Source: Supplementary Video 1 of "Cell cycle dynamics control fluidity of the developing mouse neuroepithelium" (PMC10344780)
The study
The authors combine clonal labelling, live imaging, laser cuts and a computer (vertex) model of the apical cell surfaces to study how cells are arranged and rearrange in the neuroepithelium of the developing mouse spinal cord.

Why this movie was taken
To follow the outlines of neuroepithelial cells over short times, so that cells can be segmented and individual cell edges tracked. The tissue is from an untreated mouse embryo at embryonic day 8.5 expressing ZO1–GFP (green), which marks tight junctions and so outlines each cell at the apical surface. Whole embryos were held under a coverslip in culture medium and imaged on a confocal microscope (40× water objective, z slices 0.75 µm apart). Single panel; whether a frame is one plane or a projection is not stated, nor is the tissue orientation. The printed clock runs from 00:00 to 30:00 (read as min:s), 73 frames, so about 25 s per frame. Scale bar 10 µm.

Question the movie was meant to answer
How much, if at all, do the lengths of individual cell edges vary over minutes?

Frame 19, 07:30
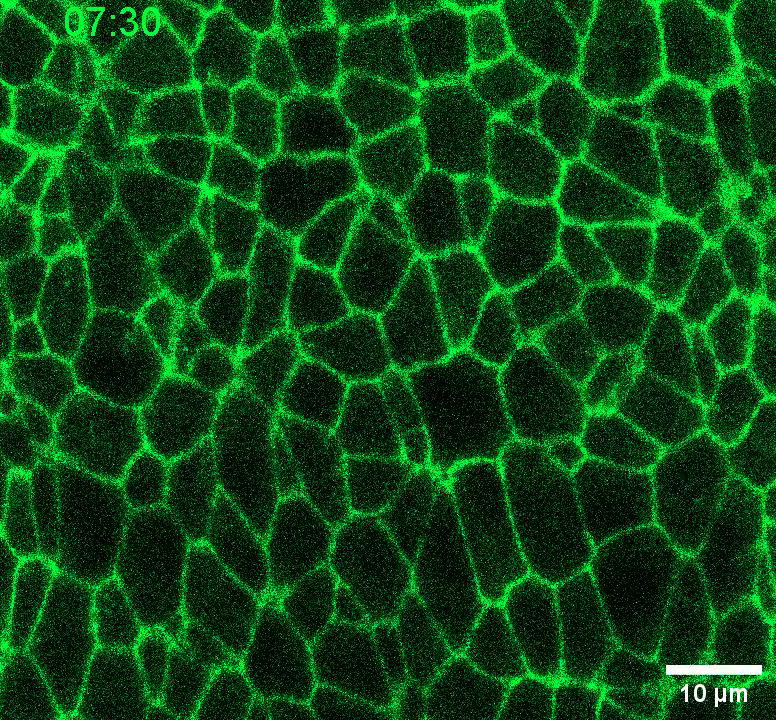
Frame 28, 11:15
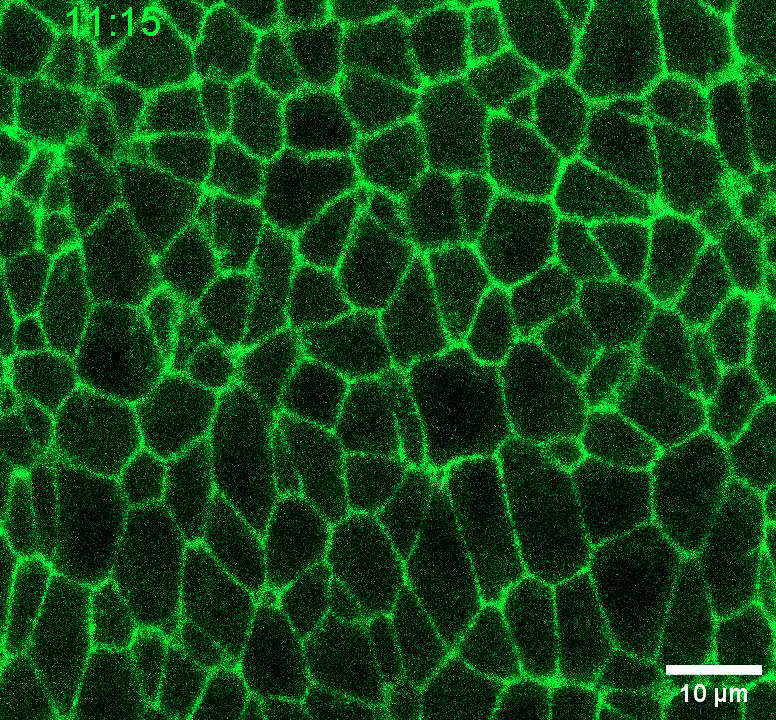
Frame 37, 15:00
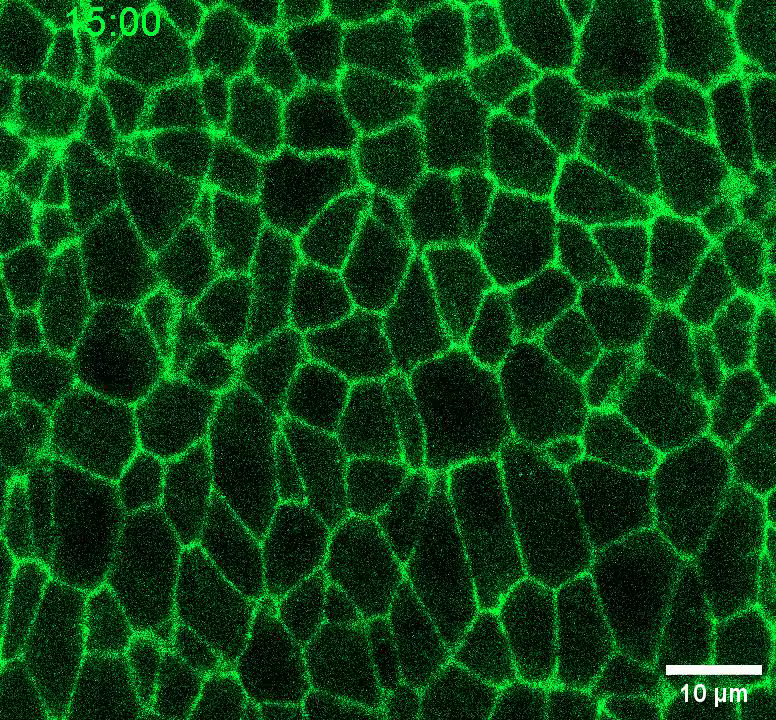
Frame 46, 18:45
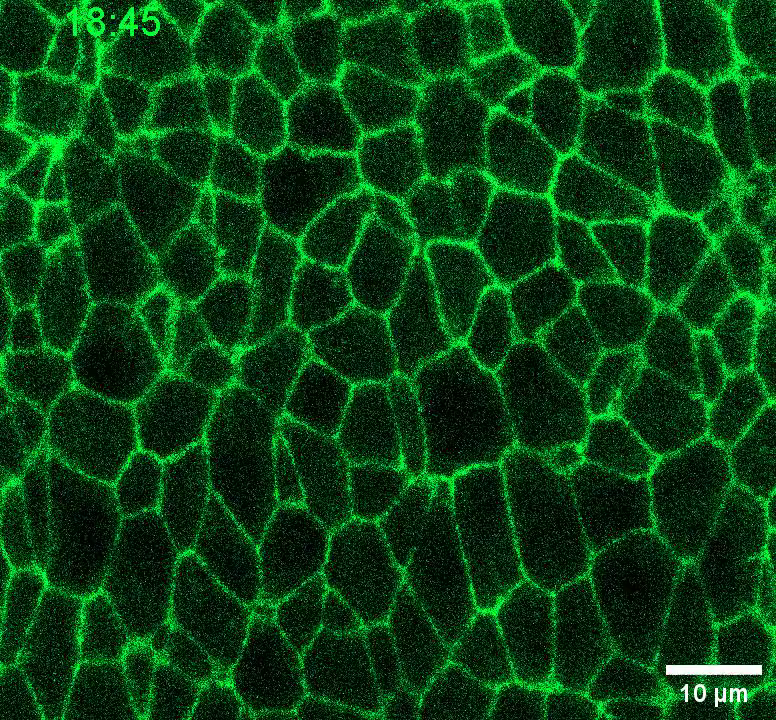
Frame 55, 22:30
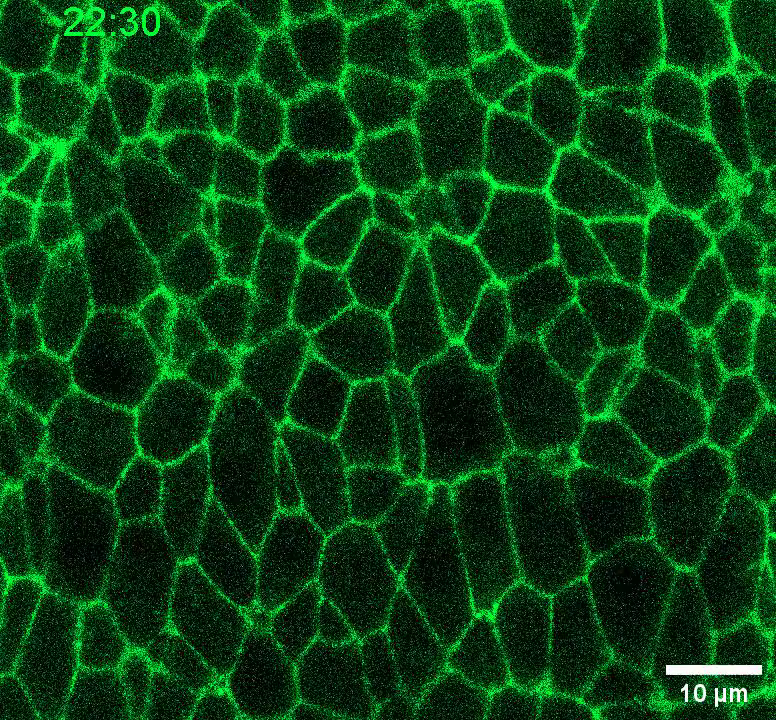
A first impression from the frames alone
A face losing about 70% of its area deforms its neighbours unequally. The face falls from about 53 to 15 µm² and becomes hazy with ZO1. The cell below is drawn from a blunt end into a sharp point, while the crescent-shaped neighbour enlarges to about 19 µm². A uniformly shrinking face should pull more evenly, so the pull, or the stiffness of the neighbours, is probably anisotropic. Premitotic narrowing, apical exit and a descending nucleus all fit. An unequal division that left the crescent as a sister is less likely, because the crescent is present well before it grows.

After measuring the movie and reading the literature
One cell surface shrinks; neighbours respond unevenly
In one 30-minute movie of the early mouse spinal cord, 1 of about 104 tracked cell surfaces shrinks by about 70% while one of its seven touching neighbours is drawn to a sharper point; the neighbours' shapes, but not their areas, change more unevenly than is usual in this tissue, and whether a directional pull causes this is untested.

The early mouse spinal cord is a sheet of tall cells whose nuclei travel up and down, changing the area each cell shows at the surface. What follows is one event in one movie. Two tests that would settle its cause, nuclear and depth imaging and laser cuts of the neighbours, cannot be run here.

SEEN. One face of 104 falls from 54 to 15 µm², slowly for 15 minutes, then at up to 3 µm²/min. The 5-95% range is 0.77 to 1.47 of starting area; this face ends at 0.29. Fresh segmentation agrees until frame 49; later outlines are hazy and uncertain by about 5 µm². Drift, bleaching and splicing do not explain the loss. Its interior turns from darker to brighter than expected, by about 2 SD, while the small crescent stays dark. The lower neighbour's aspect ratio rises from 1.6 to 2.5, first of 109, though it was already narrow at the start. The crescent's growth is unsteady, 17% after frame 19, and two other neighbours gain more in the fast phase.

UNEVEN BEYOND BACKGROUND? Evidence is divided. Area scatter among the seven neighbours is ordinary: 20 of 85 other neighbourhoods match or exceed it. Shape scatter is not: 5 of 85 do, and 3 of 85 in the fast phase. These comparisons followed from seeing the event. The reader's argument that uniform shrinkage pulls evenly is wrong: an isotropic model in a uniform sheet gave 0.86 to 1.33-fold shape changes, and frog neural plate work shows isotropic constriction elongating neighbours. Yet that model gives the pointed cell only 1.02 to 1.09, against 1.43 to 1.54 observed. It also predicts most elongation in the wrong neighbour, so it describes this patch poorly. The pointed cell's rate of elongation follows the shrinkage no better than unrelated cells do. A directional pull is neither shown nor excluded.

INFERRED. Autonomous apical constriction is the best explanation, perhaps as the nucleus leaves the apex. Premitotic constriction has support in chick and mouse but conflicts with the source paper. Daughter narrowing matches Extended Data Fig. 3 in rate, without a division seen. Ingression and local sinking remain possible. The crescent, present from frame 1, is not a newborn sister.

The paper used these movies for edge-length fluctuations and excluded edges near strongly fluctuating cells; Figs 2, 4, 5, Extended Data Fig. 3 and Fig. S4 do not discuss the event. The other movies opened cannot test it. This is one well-resolved case of a known behaviour.

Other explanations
Rivals 1-3 concern why the cell constricts and can coexist with the best explanation; none is directly tested.
1. Daughter narrowing as its nucleus descends (about 25%). For: Extended Data Fig. 3B, 17 cells at E10.5, daughters about 45 to 20 µm² in roughly 30 min. Against: no division seen; the only plausible sister, the small right-hand face, grows 20 to 25 µm².
2. Premitotic constriction (about 20%). For: chick cells constrict in the 30 min before anaphase; fixed mouse mitotic cells 41% smaller. Against: the source paper finds M phase more than twofold larger; no division follows.
3. Apical exit or ingression (about 15%). For: haze, loss of 2 of 7 contacts; pulsed constriction before ingression at the mouse primitive streak. Against: the face is still there at the end.
4. Local tilt or sinking (about 15%). For: edge contrast of the face falls 28.7 to 22.6 while the tissue's falls 36.3 to 34.2; plane or projection not stated. Against: a 70% loss by tilt alone needs about 70 degrees (geometry), with neighbours mostly keeping their area. May explain part of the haze. No z data to test it.
5. Crescent as a sister from an unequal division: rejected, it is visible from frame 1.
6. Anisotropic pull or neighbour stiffness: about 15%. For: shape scatter and the pointed cell's first rank in 109. Against: ordinary area scatter, rate correlation inside the null, one event.

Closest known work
Nearest: PMC10733383 (opened, passages). Xenopus neural plate: scattered isotropically constricting cells elongate and expand neighbours, with vertex models. Same: a constricting cell beside an elongating one, explicitly without anisotropic pull. Left as new: one live event in E8.5 mouse spinal neuroepithelium with per-neighbour measurements, and one neighbour elongating beyond my simple isotropic model.
PMC10570144 (opened, passages): pulsed, cell-cycle-linked constriction live in chick; fixed mouse mitotic cells smaller. Differs: no per-neighbour analysis in the passages read.
PMC10171865 (opened, passages): mouse ZO-1-GFP, ratchet-like constriction with asynchronous junction shrinkage and falling junction number. Differs: E7.5 primitive streak, complete ingression.
PMC6633395 (opened, passages): mouse posterior neuropore, ROCK-dependent constriction linked to nuclear movement; fixed tissue in the passages read.
PMC7895924 (not opened, abstract only): Vangl2-mosaic cells prevent constriction in neighbours.
PMC10344780 (source, opened).

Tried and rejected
Drift, splice, bleaching and saturation as causes of the loss. Haze as a pure size effect: the crescent argues against it, but the residual is only about 2 SD and other small faces are as bright. Unusual area unevenness: rejected, 20 of 85. 'All unevenness is background': also rejected, shape scatter is rare (5, 6 and 3 of 85). No neighbourhood lacking the pointed cell holds a neighbour elongating as much: 4 of 85 reach it and all 4 touch that same cell, which means the null cannot say which contact drove it. Timing: taper rate correlation inside the null; right-hand face (aspect ratio, 0.67) and dark cell (-0.66) outside it, but picked post hoc. First vertex model leaked area at its boundary and favoured the passive explanation (taper ranked 2nd-4th); discarded for a conserving one. Search for ZO-1 haze over shrinking apices: no direct match. Absolute areas (mean 42 µm²) far exceed the paper's fixed E8.5 values (S about 12, M about 27), unexplained; trust fold changes.

